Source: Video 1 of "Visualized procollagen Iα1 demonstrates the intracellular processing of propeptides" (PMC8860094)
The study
The authors insert fluorescent proteins into the human type I pre-procollagen α1 chain and express it in cultured cells, to follow how the protein is processed, transported and secreted. Procollagen carries a propeptide at each end of its repeating structure domain; where these are cut off has been debated.

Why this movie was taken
It is the basic live recording of the two-tag construct Gr-CC in NIH3T3 mouse fibroblasts. Gr-CC has GFP in the repeating structure domain (green) and mCherry in the C-propeptide (red); where both signals overlap, the merged image looks yellow. Single merged panel, wide field with many cells of differing brightness, Zeiss LSM780 confocal microscope, magnification given as ×10. No drug treatment is mentioned. The file has 29 frames, about 15 of them distinct. Frame interval and total duration are not stated, and the frames shown have no clock or scale bar.

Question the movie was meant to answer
Where in living cells are the two tagged parts of procollagen, and how does their distribution change over time?

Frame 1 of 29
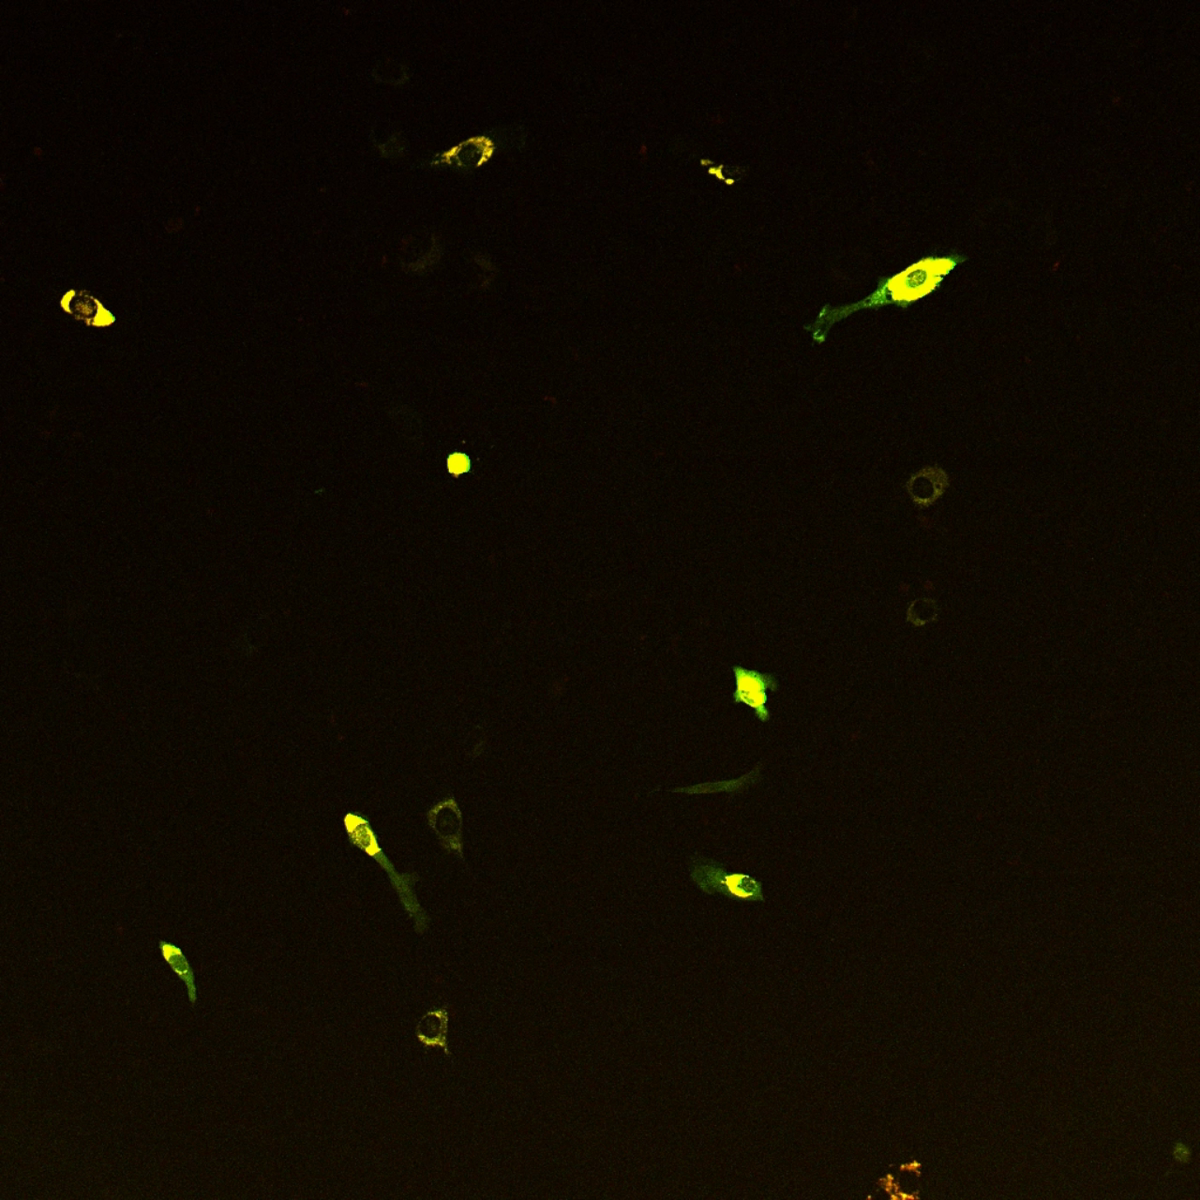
These fibroblasts are making tagged procollagen, and in most of them the two ends of the label still sit together. Normally, pro-α chains enter the endoplasmic reticulum, where the C-propeptides bring three chains together and the repeat domain folds into a triple helix. The trimer then passes through the Golgi and is secreted, and the propeptides are cut off, classically around or after secretion, although other work found N-propeptide cleavage inside cultured cells (PMC8103548). Because Gr-CC carries GFP in the repeat domain and mCherry in the C-propeptide, intact chains should show both, and separation of the signals would suggest cleavage.

Here both tags overlap in a rim or cap around a dark nucleus, as expected for ER and probably Golgi, with brighter clumps in some cells. Expression varies widely between cells, as is usual after transfection. Several strong expressers also have processes in which GFP outweighs mCherry, most clearly the long tails of two elongated cells, where mCherry reads about half the GFP or less. Perinuclear rims of some weak expressers are just as dim yet hold the two tags almost equally, so a failure to detect faint mCherry does not explain the difference. Repeat domain already parted from its C-propeptide could, but so could stray GFP fragments. At the field edge one cell, perhaps with a touching neighbour, instead holds clumps in which mCherry exceeds GFP, possibly lysosomes, where acid quenches GFP but spares mCherry (PMC11864615). One compact, round cell may be detaching, dividing or dying. A single frame cannot show transport or secretion.

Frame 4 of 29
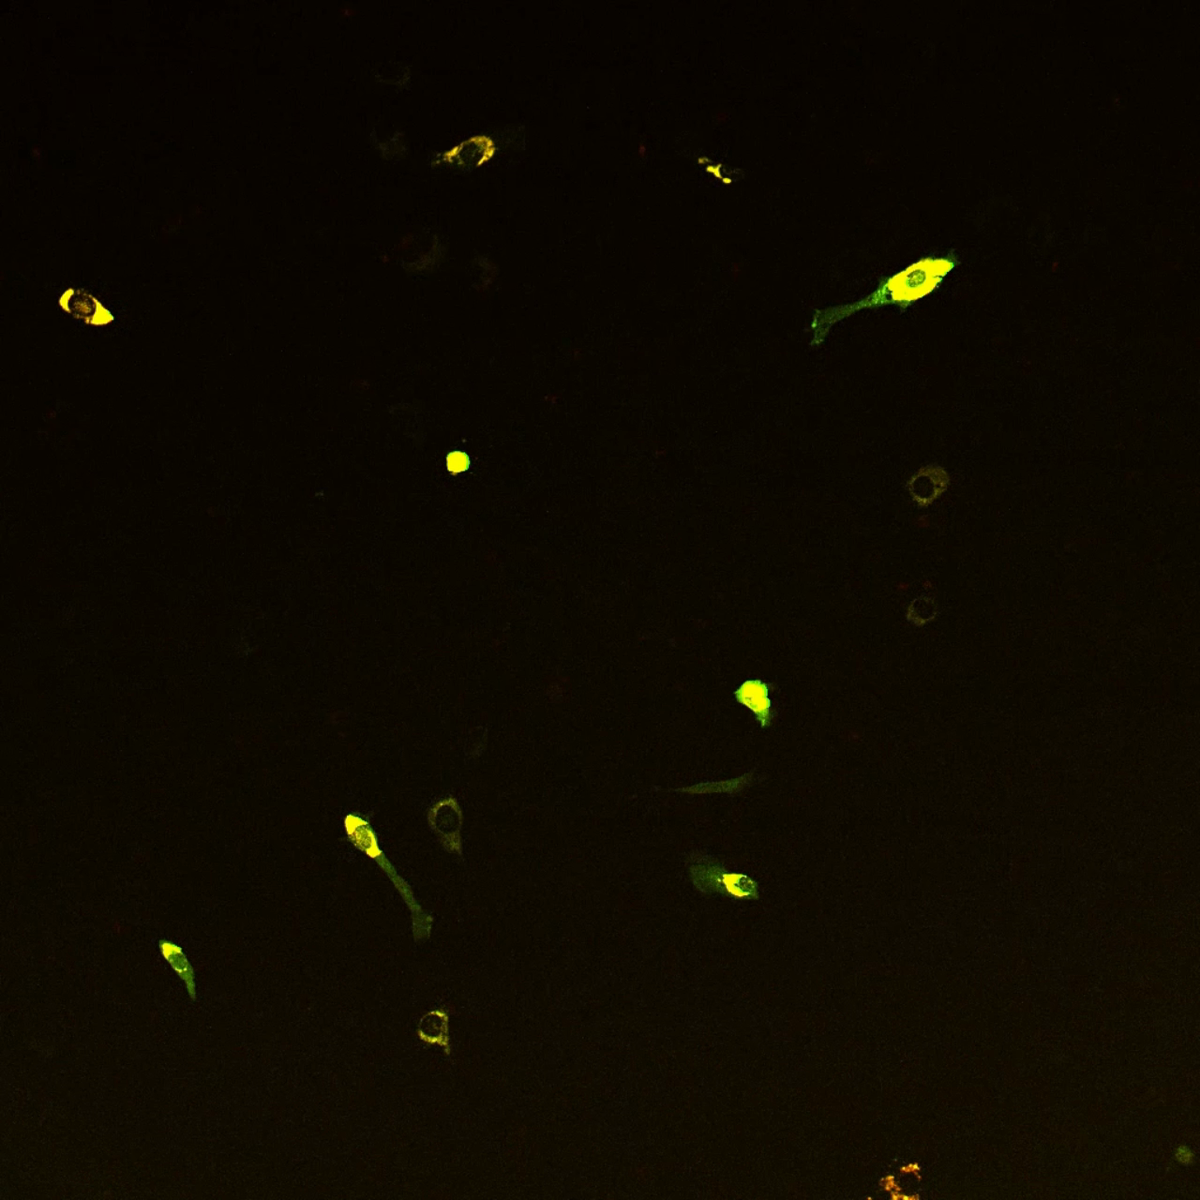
The fibroblasts are remodelling their edges while both procollagen tags stay crowded around their nuclei. The strongly expressing, multi-pointed cell has pulled in several of its protrusions and become more compact, losing nearly a fifth of its outline, and its body has stepped toward the one short tail it keeps. The long-tailed cell has lost the side bulge midway along its process, which is now straighter and ends in a small broadened foot. Such changes probably reflect actomyosin contraction and adhesion turnover rather than procollagen traffic.

GFP-rich signal follows these processes as they change shape and leaves no visible trail behind. That favours material inside the cells over collagen fixed in the matrix, though it does not show whether it is cleaved repeat domain or stray GFP. The overlapping tags are consistent with an ER and Golgi pool; the brightest cells look saturated, so modest gains or losses there would be hidden. The round cell has neither divided nor respread.

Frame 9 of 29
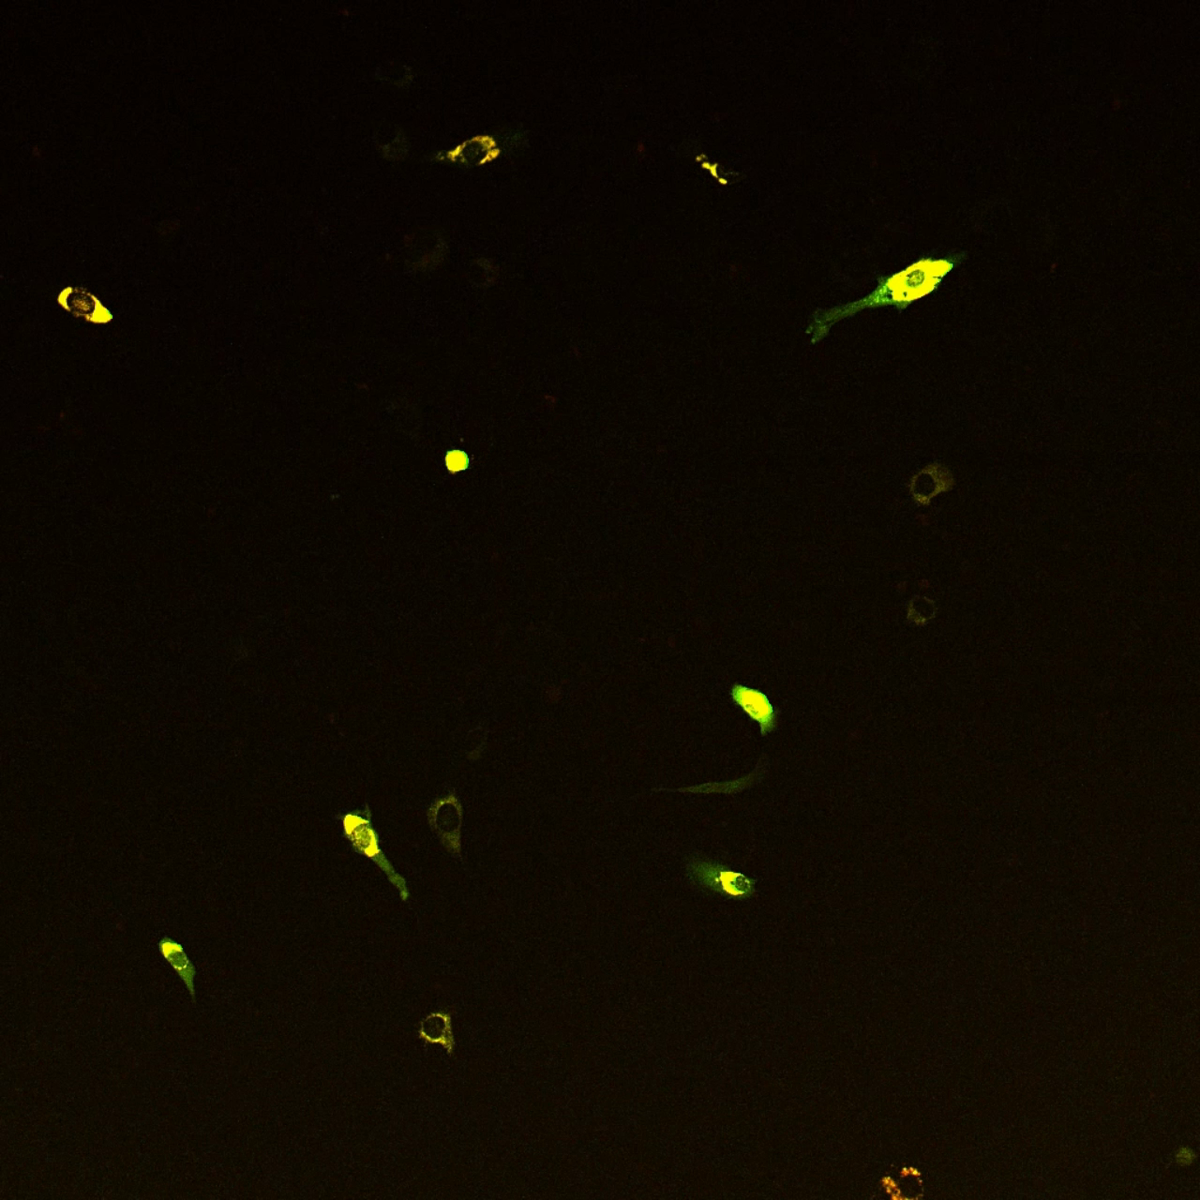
The long-tailed fibroblast is letting go of its rear attachment and reeling in its tail. Its broadened foot first shrinks to a thin, beaded tip, then the process shortens by nearly half, while small GFP-rich protrusions appear at the opposite end, beyond the nucleus. That order fits adhesion release followed by actomyosin contraction, as in other migrating fibroblasts, although the cell body has hardly moved yet.

The GFP-rich material withdraws with the tail and no detectable strand remains on the substrate, strengthening the view that it is inside the cell or carried on its surface. Its state of cleavage remains unresolved.

The compact strong expressor is becoming smoother and more elongated, and its body keeps advancing toward its short tail, so its earlier contraction seems to be part of changing direction or moving off. Across the field, both tags still overlap around the nuclei, and no clear export or new separation of them is visible. The round cell remains round.

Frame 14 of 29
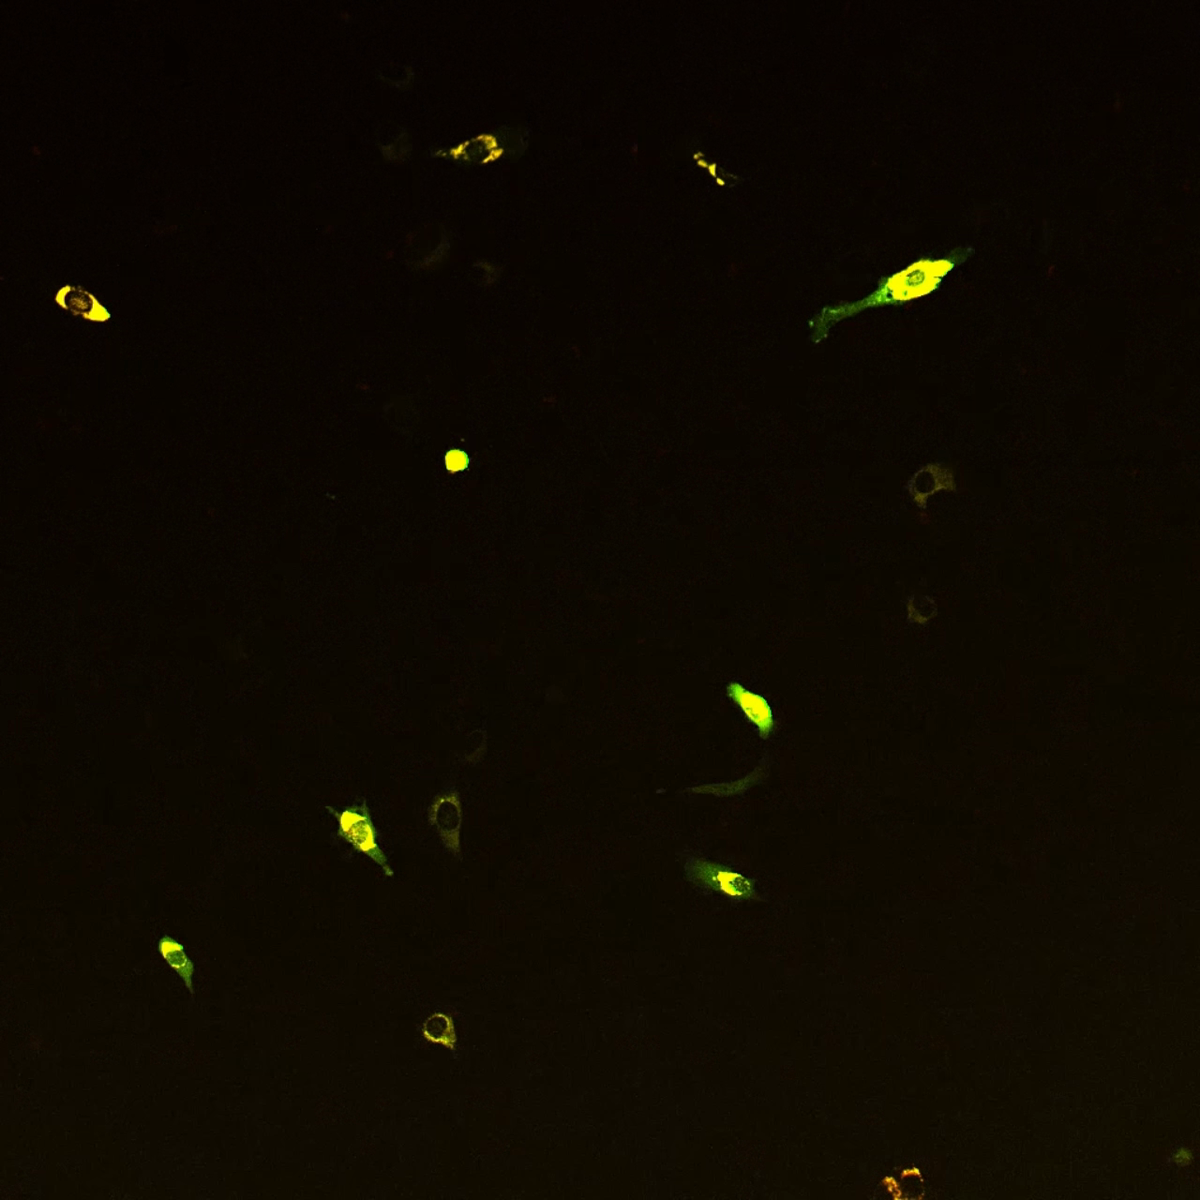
The tailed fibroblast is shifting from letting go at the rear to pushing out at the front. Its tail keeps shortening and narrowing while a new GFP-rich spike grows from the opposite end, and its body shifts slightly that way. This probably couples actin-driven protrusion to actomyosin contraction at the rear, as in other migrating fibroblasts. The large elongated cell also extends a GFP-rich tip away from its tail, but its tail stays about the same length.

GFP therefore outweighs mCherry in new protrusions as well as old tails, so this imbalance is not confined to old adhesions. Soluble GFP fragments filling thin cytoplasm could do this as readily as cleaved repeat domain.

One faint, slender cell thins its process and leaves a dim spot near the former tip, perhaps on an unseen retraction fibre. In two cells, compact clumps rearrange with both tags still overlapping, suggesting a shared Golgi or ER-derived compartment. No secretion is resolved, and the round cell is unchanged.

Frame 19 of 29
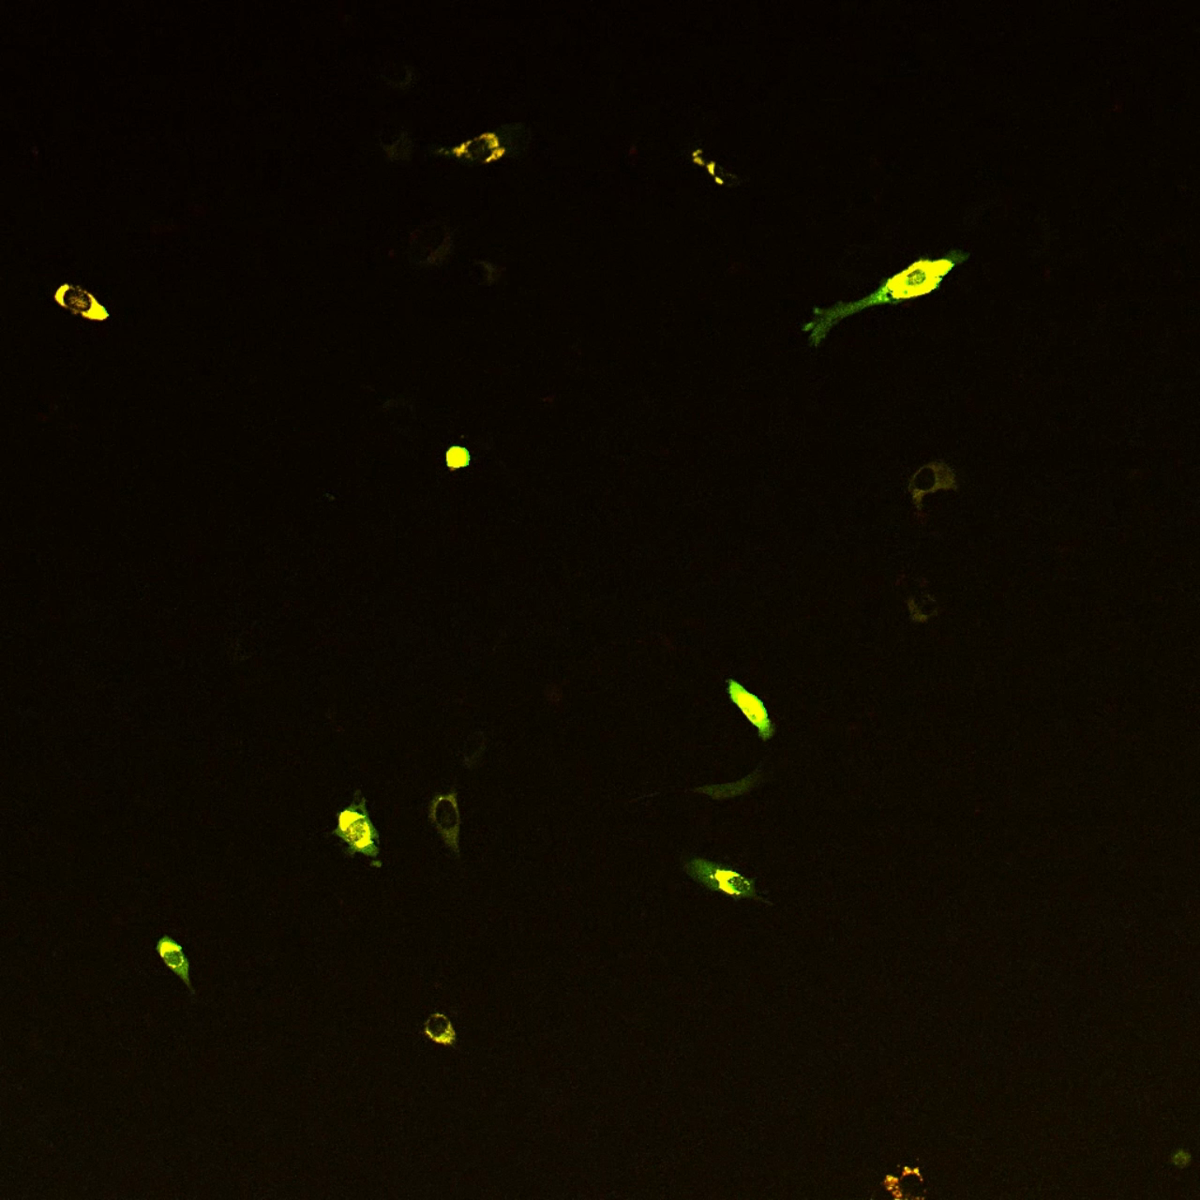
The tailed fibroblast has now lost most of its tail, in a quick collapse followed by little further shortening. This fits release of the last strong rear adhesion and elastic or actomyosin-driven recoil. A small GFP-rich knob remains just beyond the shortened end and creeps toward the cell, so it is probably still tethered by a thread too thin to resolve, although a shed fragment is possible. The single spike at the other end gives way to several short protrusions, so the front has not settled.

In one small cell the overlapping tags begin to leave the rim around the nucleus and pile up on one side, as its pointed corner is pulled in. Its total signal barely changes, so this is redistribution of existing procollagen as the cell rounds, not a burst of synthesis. The cell with a bright perinuclear clump pushes a thin spike from its narrow end.

The large elongated cell spreads its foot into separate lobes while its opposite tip draws back slightly, so that "tail" is probably an exploring protrusion. The slender cell's process shortens, and a faint thread beyond it supports a retraction fibre. GFP still dominates the larger extensions while both tags overlap around nuclei. The movie shows cell remodelling, but no resolved procollagen export or new cleavage.

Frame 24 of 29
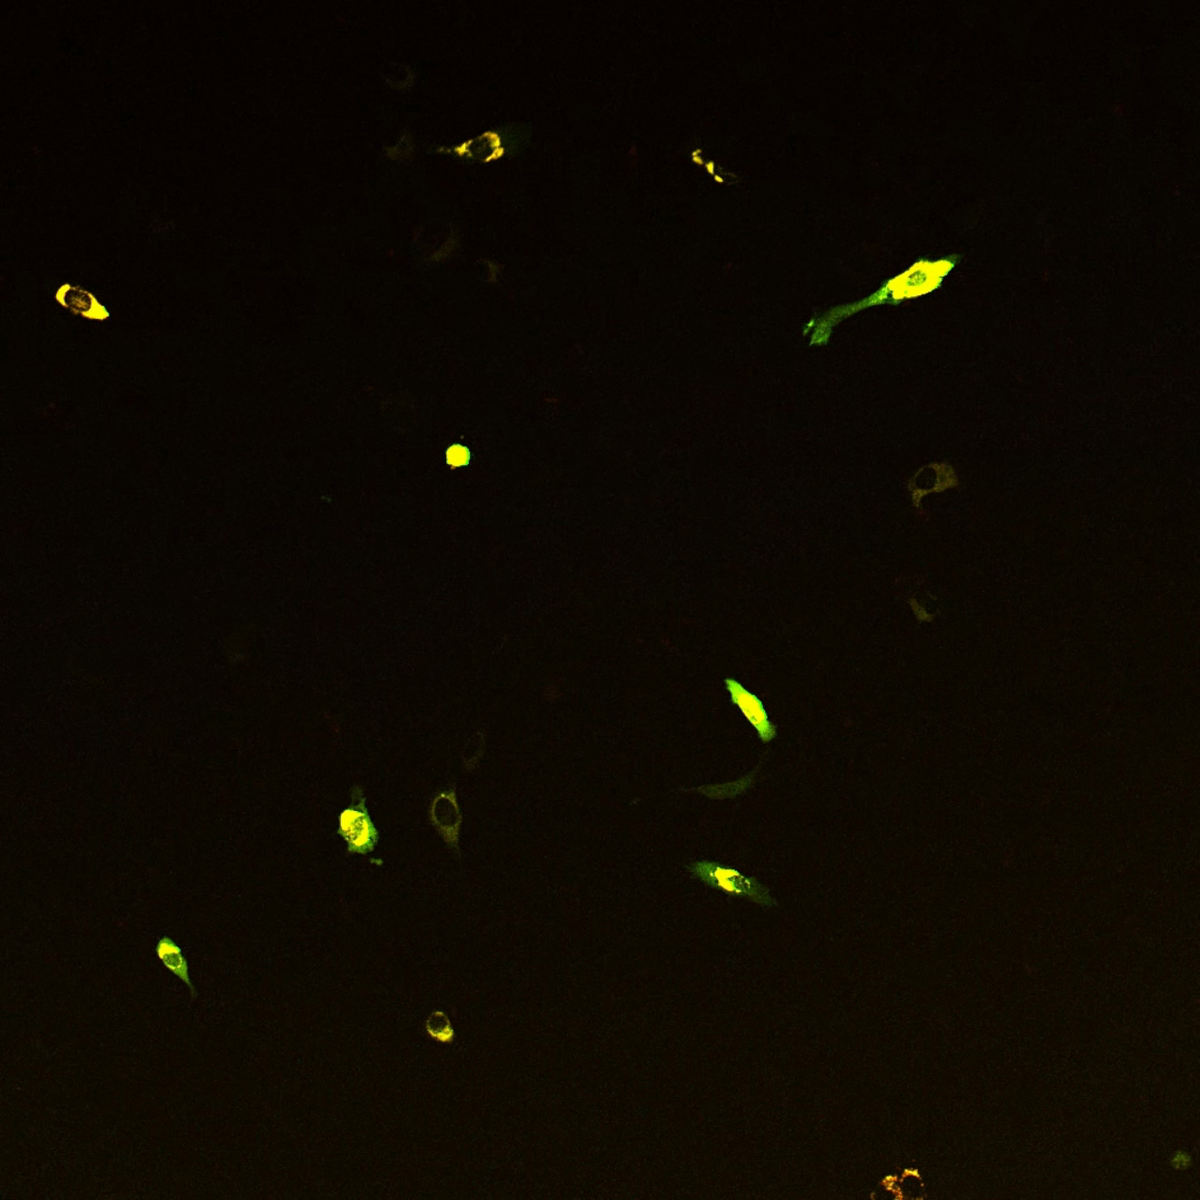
The fibroblasts keep redirecting their protrusions without settling into clear migration. The cell with a bright perinuclear clump changes most: its thin spike fans into a broad, GFP-rich extension as the opposite, previously broad end narrows. This probably reflects a shift in actin assembly from one end to the other. The clump stays beside the nucleus with both tags overlapping, so the secretory compartments do not visibly follow the new edge.

The large elongated cell thickens and then further spreads its foot, while its opposite tip retreats, which supports exploratory probing. Its foot brightens in GFP and mCherry in nearly constant proportion, as expected for more cytoplasm there rather than newly separated tags. The formerly tailed cell pulls in its side protrusions, but sends a faint fan out from the end away from its old tail. Its knob briefly joins the cell margin and then stands apart again as a double bead; rejoining favours a tethered remnant over a shed one. The slender cell's thread fades to a short stub and a faint distant spot, probably a remnant of its retraction fibre.

In the small cell, the overlapping tags gather into a still tighter cap as its outline shrinks, with little loss of total signal. That fits redistribution within the ER or Golgi of a rounding cell; it shows no tag separation.

